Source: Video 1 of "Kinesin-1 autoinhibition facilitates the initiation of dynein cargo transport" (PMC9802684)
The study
The authors work with the fungus Aspergillus nidulans, which grows as tube-shaped hyphae. They study how regulation of the microtubule motor kinesin-1 (gene kinA) relates to transport by the opposite-direction motor dynein, using live imaging of wild-type and kinA mutant strains.

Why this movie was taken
It is the wild-type reference for a matching movie of a kinA mutant (kinA K895*, a premature stop codon near the end of the protein). One living hypha is shown in a single greyscale panel. Microtubules are labelled with GFP-TubA (GFP-tagged tubulin), so brighter signal means more labelled tubulin. A yellow arrow marks the hyphal tip. Cells were grown overnight at 32°C in minimal medium and imaged at room temperature on an inverted fluorescence microscope (Nikon Ti2-E, 100x oil objective). 60 frames, 0.04 s exposure, 1 s between frames; the printed clock runs from 0 to 59 s. Scale bar 5 µm.

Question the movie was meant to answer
How are microtubules arranged near the tip of a wild-type hypha, and how do they and their ends behave over one minute?

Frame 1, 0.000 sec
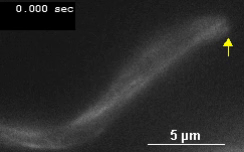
The hypha is a tube-shaped cell that grows at its apex, and its microtubules serve as tracks between that growing tip and the cell body behind it. From other work in *Aspergillus nidulans*, most microtubules near the tip point their dynamic plus ends toward the apex. Kinesin-1 walks that way and helps bring dynein to the plus ends, where dynein picks up cargo such as early endosomes and carries it back. Because a kinesin-1 mutation could disturb dynein by altering the tracks themselves, this wild-type cell sets the baseline: whether microtubules reach the tip, and how their ends grow and shrink.

At the start, the cell has a few tracks lying along its long axis. GFP-TubA marks a long filament or bundle that follows the hypha from the bend toward the apex, with labelled tubulin extending almost to the marked tip. The brightest stretch, just ahead of the bend, probably contains several overlapping microtubules, and separate strands run behind the bend. The haze filling the cytoplasm is probably unpolymerized tubulin plus out-of-focus microtubules, so single ends are hard to pick out. One frame cannot show polarity or dynamics; those depend on whether ends near the apex advance or retreat.

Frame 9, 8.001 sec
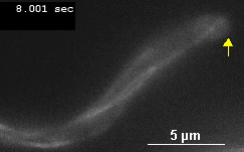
Microtubules near the apex are being remodelled within seconds. For the first few seconds a continuous track runs along one flank almost to the apex. Its outermost 1 µm or so disappears between 3 and 4 s, and the stretch behind dims by 5-6 s, leaving a fainter line and, by 7-8 s, a short streak inside the dome. One microtubule of a bundle probably reached the tip, underwent catastrophe and shrank back, leaving others behind. A loss of about 1 µm/s would be fast but resembles depolymerizing apical microtubules in *Neurospora* (about 58 µm/min; PMC3741187). Because it falls between two frames, a filament moving out of focus remains possible.

Farther back, the brighter part of the bundle now extends roughly 1 µm closer to the tip and stops fairly sharply. That would fit a plus end growing along an existing microtubule. A second strand becomes distinct along the opposite flank, so this region holds at least two tracks. Strands at the bend sharpen too, without a clear advance of their ends, so some of these gains may reflect filaments shifting into focus. The hypha itself shows no clear elongation.

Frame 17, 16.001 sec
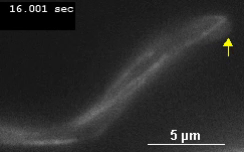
At least two plus ends are probably growing steadily toward the apex. The front of the brighter bundle segment, which had already advanced about 1 µm, moves roughly another 1 µm tipward by 16 s. In the dome, the front of the short streak advances about 1.1 µm over the same time and reaches the extreme apex by 16 s. Both move at about 0.13-0.14 µm/s, or 8 µm/min. Their gradual, one-way progress at a shared rate makes polymerization more likely than a focus shift, although sliding cannot be excluded without a reference mark on the filaments. A microtubule has thus probably regrown to the tip after the earlier loss there.

From about 12 s a second, fainter line along the opposite flank of the dome converges on the same spot, or one filament may curl beneath the apical membrane. Such convergence would bring plus ends, where dynein loads cargo, close together.

Behind the bend, the end of the strand along the outer wall holds still until about 12 s, then advances roughly 0.5 µm by 16 s, so a third end may be leaving a pause. The second strand ahead of the bend sharpens, but its apical end hardly moves, so it could be paused or simply better focused.

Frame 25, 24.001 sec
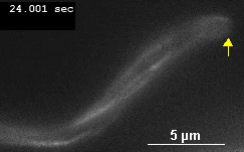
The microtubule array shows different ends in different states at once, as expected from dynamic instability. The line that had reached the extreme apex is lost progressively from its tip side: its inner end moves back about 0.8 µm between 20 and 24 s, roughly 0.2 µm/s, toward a point nearly 2 µm behind the apex. Its partner on the other flank dwindles to a spot and then a faint arc, leaving the dome with mostly diffuse tubulin by 24 s. The first microtubule probably underwent catastrophe soon after tip contact and shortened. Such shrinkage is slow, however, so a filament tilting gradually out of focus remains possible.

Farther back, other ends probably grow. The second strand, which seemed stalled, extends faintly about 1.2 µm tipward (0.14 µm/s, 8-9 µm/min), making a lasting pause unlikely. The strand behind the bend lengthens by roughly 1 µm and curves around it, following the cell wall. Its rate is about 0.1-0.15 µm/s (6-9 µm/min), approximate because its front fades gradually into faint signal.

The main bundle's front slows, gaining only about 0.4 µm. A short segment about 1 µm behind it stays brighter than its neighbours from about 16 s and peaks at 24 s. This fits two microtubules overlapping or crossing there.

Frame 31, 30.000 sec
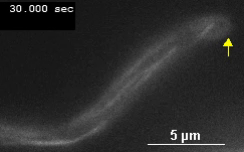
Growth around the bend speeds up while the apical dome regains a microtubule. The strand rounding the bend lengthens by about 1.2 µm along the cell wall. That is roughly 0.2 µm/s (12 µm/min), somewhat faster than in the previous interval, so this is probably the same plus end still polymerizing, and it is now the clearest growing end.

In the dome, a faint spot remains or appears by 25-26 s where the earlier line had been lost, and it becomes an oblique line just over 1 µm long by 30 s, pointing toward the apex. A shortened microtubule may be growing again. Much of the gain comes in the last second, though, faster than typical growth, so a new arrival was probably also moving into focus.

The bright bundle ahead of the bend dims between 28 and 30 s, its tipward part about a second before the part nearest the bend, leaving finer strands. An overlapping microtubule may have shortened back past the bend at 1 µm/s or more, but the filaments could also have shifted in depth. The short bright segment near the main front weakens after 25 s but remains visible for a few seconds, so any overlap there lasted well beyond one frame. The central strand's apical end and the second strand's end gain only 0.1-0.4 µm and may be nearly paused.

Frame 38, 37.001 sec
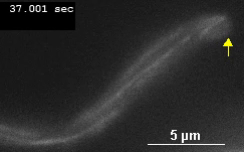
Several plus ends probably grow toward the apex in this interval. In the dome, the oblique microtubule's front advances about 0.9 µm between 30 and 35 s, roughly 0.2 µm/s (11-12 µm/min). It then stays near the apical membrane through 37 s. Its visible rear end hardly moves, so the line lengthens rather than sliding forward whole, which strengthens the case for polymerization. The halt probably reflects contact with the cell cortex, with no catastrophe visible yet. The rest of this microtubule probably lies out of focus behind it.

The central strand stays put until about 32 s, then extends about 1 µm, nearly closing the gap to the dome line. Its renewed advance, at about 0.2 µm/s (12 µm/min), fits an end leaving a pause. The second strand along the opposite flank creeps forward about 0.6 µm, or 0.1 µm/s (6 µm/min).

The strand rounding the bend loses its sharp front and blends into diffuse signal, probably because it dips out of focus. Even so, the limit of its signal moves about 1 µm farther along the outer wall, near 0.14 µm/s (8 µm/min), so it is probably still growing. No clear shrinkage is visible.

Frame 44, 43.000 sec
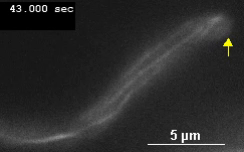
The strand rounding the bend keeps growing toward the apex. Its end becomes sharp again by 39 s on the outer side of the curve and advances about 1.2 µm by 43 s, drawing alongside the central strand. Its rate is about 0.3 µm/s (17-18 µm/min), the fastest steady extension so far. Meanwhile the part of this strand at the bend swings about 0.4 µm away from the outer wall, cutting the corner. The filament is therefore displaced bodily as well as lengthened, which may tighten its course and add slightly to the apparent advance.

Near the apex, the gap between the central strand and the dome line closes by about 39 s. The central microtubule may have grown past the dome line's rear, or the two may be one filament whose middle had left focus. Either way, a nearly continuous track now runs to the dome. Its apical end has stayed near the membrane for about 8 s without clear shrinkage, so tip contact does not trigger immediate catastrophe here. The second strand on the opposite flank advances about another 0.8 µm toward the dome.

Behind the bend, a bright segment lengthens tipward, mostly in the last second. A second plus end may be growing along the first filament, but the jump suggests focus contributes.

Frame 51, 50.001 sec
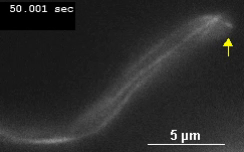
The microtubule array now reaches the extreme apex again, and its end there lies against the apical membrane. A short streak appears beyond the dome line between 46 and 48 s, and by 50 s it angles across the tip, making a hook with that line. The stalled plus end may have resumed growth and been deflected along the cortex. However, roughly 0.7-1 µm appears in about 2 s, faster than earlier growth, and a small gap remains, so a microtubule probably also came into focus. The second strand, which had been creeping along the opposite flank, now meets the dome line near the bend of this hook, restoring the convergence seen around 16 s.

The strand rounding the bend extends about another 1 µm beside the central strand until the two nearly merge. That is roughly 0.15 µm/s (9 µm/min), slower than before, although its end is hard to separate where the strands touch. Farther back its track shifts sideways by about 0.4 µm to the outer wall again, mostly between 47 and 50 s, reversing its earlier inward swing. This back-and-forth displacement points to changing forces on the filament rather than growth alone.

The bright segment behind the bend gains no ground, weakening the earlier suggestion of a second growing end there.

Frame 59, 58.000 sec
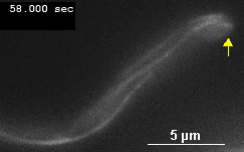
The apical microtubules stay at the tip and change shape rather than retreat. By 54-55 s the separate dome line and tip streak give way to one smooth arc ending at the apical membrane. At 55-56 s this arc runs about 0.3 µm inward of where the hook bent. By 57 s its crest has sprung outward again by about 0.25 µm, in roughly a second, and it remains there at 58 s. This supports a single filament deflected along the cortex and flexing reversibly, too fast for polymerization alone. Its meeting with the second flank strand, which still runs along the outer side of the dome, could exaggerate the change. Motor forces, cytoplasmic movement or pushing by polymerization against the tip could all bend it.

The strand rounding the bend separates again from the central strand. Its end advances about another 0.75 µm by 55 s (0.17 µm/s, 10 µm/min), then stops and may slip back slightly by 58 s, so it has probably paused. Its earlier near-merging was probably brief side-by-side alignment, not lasting bundling.

Over the minute, this wild-type hypha keeps long tracks extending to the apex while individual ends repeatedly advance, pause and disappear, without clear hyphal elongation.

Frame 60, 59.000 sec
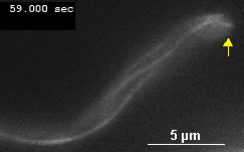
The microtubule array barely changes in this last second. The apical microtubule keeps its bent course and its end stays against the tip membrane. Its crest moves by no more than about 0.1 µm, and the limb between crest and tip shifts by a similar amount, within the small flexing already seen. The line and the second flank strand beside it blend more closely near the crest, so any apparent sharpening of the bend there need not mean that one filament changed shape.

The central strand becomes slightly more kinked, and a fainter flank strand sharpens, probably through small shifts in position or focus. The strand rounding the bend shows no clear advance or retreat, consistent with a pause, but one second is too short to establish one. The movie thus ends with several tracks still running tipward and at least one reaching the apex.

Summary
Microtubules in this wild-type hypha form a few long tracks along the cell axis. From other work, their plus ends mostly face the apex, kinesin-1 is needed to accumulate dynein there, and dynein picks up cargo there (PMC7649786). This movie shows the tracks, not motors or cargo.

Labelled tubulin extends almost to the tip at 0 s, but the outermost 1 µm is lost between 3 and 4 s. A streak then grows at about 0.13 µm/s and reaches the apex by 16 s, where lines along both flanks converge. From 20 to 24 s its end moves back about 0.8 µm, probably through catastrophe, though focus loss remains possible. A new dome line lengthens to the membrane by about 35 s and joins a nearly continuous track by about 39 s. By 50 s the array bends across the apex, and it stays there, flexing, until 59 s.

Meanwhile, a strand rounding the bend extends about 7 µm between 12 and 55 s, averaging 0.16 µm/s, then stops. A second strand along one flank advances more slowly and reaches the dome by about 48 s. Individual ends thus turn over while some tracks persist, keeping the apex connected for much of the minute.

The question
Near the tip, several roughly parallel microtubules or bundles run lengthwise, and some reach the apical membrane, converge or bend along it (16, 37, 50 and 59 s). Ends advance tipward at roughly 0.1-0.3 µm/s, pause, and sometimes disappear.

The movie answers the arrangement clearly and the end behaviour only partly. Growth is supported by gradual extension of several ends. Shrinkage is supported by one progressive retreat in the dome (20-24 s), and more weakly by fast losses at 3-5 s and, ahead of the bend, at 28-30 s. Polarity is not directly marked, overlapping filaments cannot be counted, and one focal plane in one hypha gives no reliable frequencies. It cannot by itself show a mutant difference.

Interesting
1. Microtubules repeatedly meet on one side of the dome, off its centre (16 and 50 s, with an end nearby at 37 s). A cortical site may capture plus ends, although dome geometry could guide them there. The cell-end marker TeaA, which growing microtubules carry to the tip (PMC4860496), is a candidate. Confidence: low to moderate. Test: image TeaA with microtubules in three dimensions, then repeat without TeaA.

2. Tip contact has variable outcomes. One line retreats within seconds of reaching the apex at 16 s, yet an end or its successor stays near the membrane from about 35 s to the end. Both dome losses (4 and 24 s) stop at nearly the same place, somewhat under 2 µm behind the apex, where a line later extends again. A rescue site could explain this, but so could a filament that leaves focus there. Confidence: low, because filament identity and focus are uncertain. Test: measure dwell times and rescue positions with fast volume imaging and an EB1 marker, with and without the kinesin-7 KipA.

3. Filaments move sideways reversibly: the strand at the bend swings about 0.4 µm inward (37-43 s) and returns by 50 s, and the apical arc flexes by about 0.3 µm (50-57 s). Motors, polymerization against the tip or cytoplasmic movement could load them. Confidence: moderate for movement, low for cause. Test: track photobleached marks while inhibiting dynein or slowing polymerization.

